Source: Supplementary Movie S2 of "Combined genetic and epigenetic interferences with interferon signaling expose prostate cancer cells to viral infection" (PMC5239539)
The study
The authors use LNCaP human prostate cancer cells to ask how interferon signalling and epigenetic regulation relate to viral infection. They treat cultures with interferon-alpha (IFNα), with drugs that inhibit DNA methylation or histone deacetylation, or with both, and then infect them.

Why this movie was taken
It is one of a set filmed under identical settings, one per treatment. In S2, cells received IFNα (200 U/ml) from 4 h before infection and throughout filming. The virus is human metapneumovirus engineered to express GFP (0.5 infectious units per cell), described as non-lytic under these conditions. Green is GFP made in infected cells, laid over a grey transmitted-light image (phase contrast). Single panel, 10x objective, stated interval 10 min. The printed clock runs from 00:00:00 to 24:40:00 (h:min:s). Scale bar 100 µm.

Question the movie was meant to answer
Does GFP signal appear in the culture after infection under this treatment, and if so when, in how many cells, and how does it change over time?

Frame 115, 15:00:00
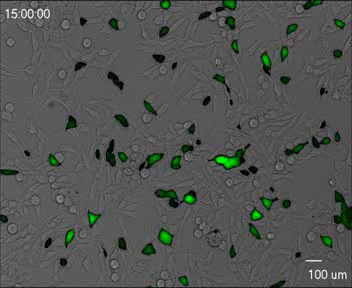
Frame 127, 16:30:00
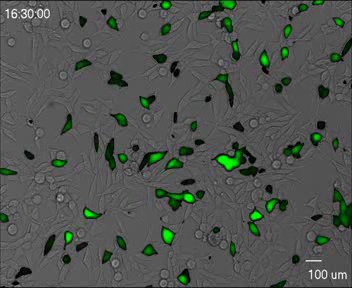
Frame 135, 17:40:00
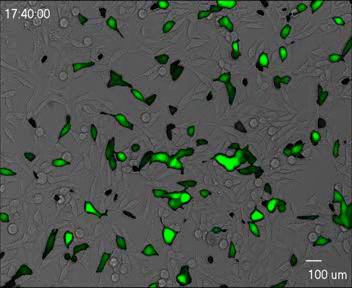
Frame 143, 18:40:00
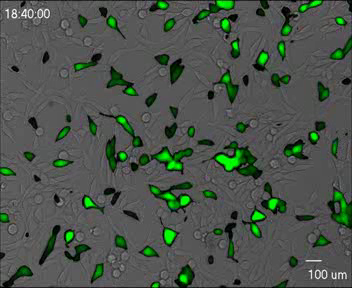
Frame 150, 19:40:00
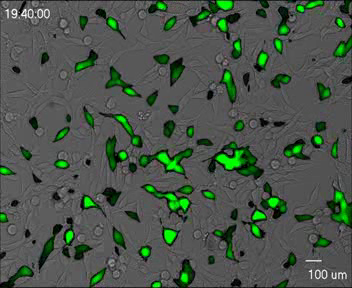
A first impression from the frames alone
One cell stays at the GFP threshold for about 11 h while its neighbour becomes bright. Seen: a compact dark (threshold) cell is present here at 13:20. A dark cell sits at nearly the same place in the sampled frames through 24:40 without turning clearly green, with a second dark cell beside it from about 20:20. The tall neighbour shows first as dark specks at about 15:00, is green by 16:30-17:40 and later saturates. The earliest positives passed from dark to green in about 2 h. Inference: viral expression started in this cell but was held at a low plateau. Possible causes are defective viral genomes, a rare cell with a working antiviral response, or a balance between GFP synthesis and loss. The notes stress that threshold cells go on to brighten, so this exception may expose cell-to-cell control that population counts hide.

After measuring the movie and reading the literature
One infected cell stays dim for eleven hours
In a dish of virus-infected cancer cells, one cell switched on the virus's green marker and then stayed barely above detection for more than 11 hours, while all 30 other cells that could be followed for about 7 hours or more became clearly green; its cause cannot be read from this movie.

The tests that would settle the cause (raw GFP curves, viral RNA, STAT1 staining, defective-genome sequencing) cannot be run on this file. What follows is about one cell in a compressed overlay.

Infected cells appear first as dark patches because the overlay replaces grey with a green scale that begins at black. Dark therefore means just above the cut-off. The reader picked out a cell that stays there, and it is real: 1 of 31 tracks followed for at least 6.8 h never became clearly green, while the other 30 did.

A single spindle cell is visible at the spot well before any fluorescence. It crosses the cut-off at about 13:10 and can be followed to 24:40. Its core signal rises to about 10 of 255, falls to mostly 2-4 by 16-18 h, recovers to 7-12 by 20 h and stays there. Over the same hours the tall neighbour climbs from 8 to 191. The second dark cell at 20:20 is most likely the adjacent spindle, crossing late.

The cell's early slope is second lowest of 49, and the lowest is a fragment. Some measurements speak against a special state. Five of 31 long tracks level off or fall late at higher brightness. Four tracks fell more than this cell during its dip, although the median peer gained 26 units. Other dark cells were lost to merging or the movie's end within 5-6 h. The focal area above cut-off doubled after 20 h while the core stayed flat.

Slow dim tracks also occur in S3, RG108 without IFN: 9 of 30, about three of them near flat; S4 has 1 of 19, and S1, S5 and S7 together 0 of 26. IFN is therefore not required. Display gain seems to differ between movies, so I draw no treatment effect.

Ordinary variation in viral expression is most likely (about 65%). Defective genomes are possible: hMPV produces them, and Sendai virus and RSV distribute them unevenly among cells. A rare IFN-responsive cell is unlikely in a JAK1-deficient line whose bulk infection ignored IFN.

Figure 6 reports field GFP and percent positive only. Its IFNα panel is this movie at 22:00, and it shows the dark pair without comment. Uneven viral content between cells is well known. What is left as new is one live hMPV example.

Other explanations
1. Stalled infection from defective viral genomes: about 12%. For: hMPV accumulates defective RNAs on passage (PMC4103063); defective-genome-high cells are a distinct subpopulation in Sendai virus and RSV (PMC5630589). Against or missing: no RNA data; the stock's defective content is unknown. Untested.
2. A rare IFN-competent LNCaP cell: about 3%. For: IFN is present. Against: the line is JAK1-deficient, bulk GFP was unaffected by IFN, and similar dim cells occur in S3 without IFN. Untested: no STAT1 or ISG data.
3. Display or optical effect (cut-off, compression, cell flatness, focus, small size) as the main cause: about 15%. For: area and green change together from 15 to 18 h; area doubles after 20 h while core green is flat; four other tracks also fell in that window. Against: the median peer gained +26 then, so there was no field-wide dip; 11 h is too long for a focus event. No size-matched comparison was run.
4. Successive different cells at the spot: <2%, against tracking.
5. Dying cell or debris: about 3%. Against: it keeps a cell shape and expands late.

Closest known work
Nearest opened: PMC5630589. Sendai virus and RSV cultures split into full-length-high and defective-genome-high cells; for Sendai virus, NP mRNA kinetics follow the former, and the split persists without IFNAR1 or MAVS. Same: uneven viral content among infected cells, in related viruses. Differs: fixed-cell RNA FISH, not live GFP; not hMPV; not LNCaP.
PMC7019491 (opened): influenza single cells; high defective RNA in low-productive cells. Endpoint assay, different virus.
PMC4103063 (opened): hMPV accumulates defective RNAs on passage. Same virus; bulk, no single-cell kinetics.
PMC10901367 (abstract only): HSV-1 reporter kinetics in single cells in drops; heterogeneous. Closest in method, different virus.
PMC5671993 (abstract only): HSV-1 time-lapse onset variability.
PMC11363278 (abstract only): VSV, minimal versus high viral expression.
Left as new: one live hMPV-GFP cell held near the detection floor for about 11.5 h. No published match in 7 searches, which covered titles and abstracts only.

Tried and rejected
Different cells at the spot: rejected by tracking. Second dark cell as a daughter: not supported. Field-wide illumination or focus dip at 15-18 h: rejected, median peer +26, though 5 of 33 tracks fell. Steady rise hidden below the cut-off: rejected for the core; late area growth is a partial exception. Comparing dark-cell fractions between treatments: dropped because display gain and magnification appear to differ. First tracking run gave no output and was rewritten. Automatic focal values from frame 183 on include the bright spindle and were discarded. Not done: size-matched comparison, raw GFP, S6 and S8.

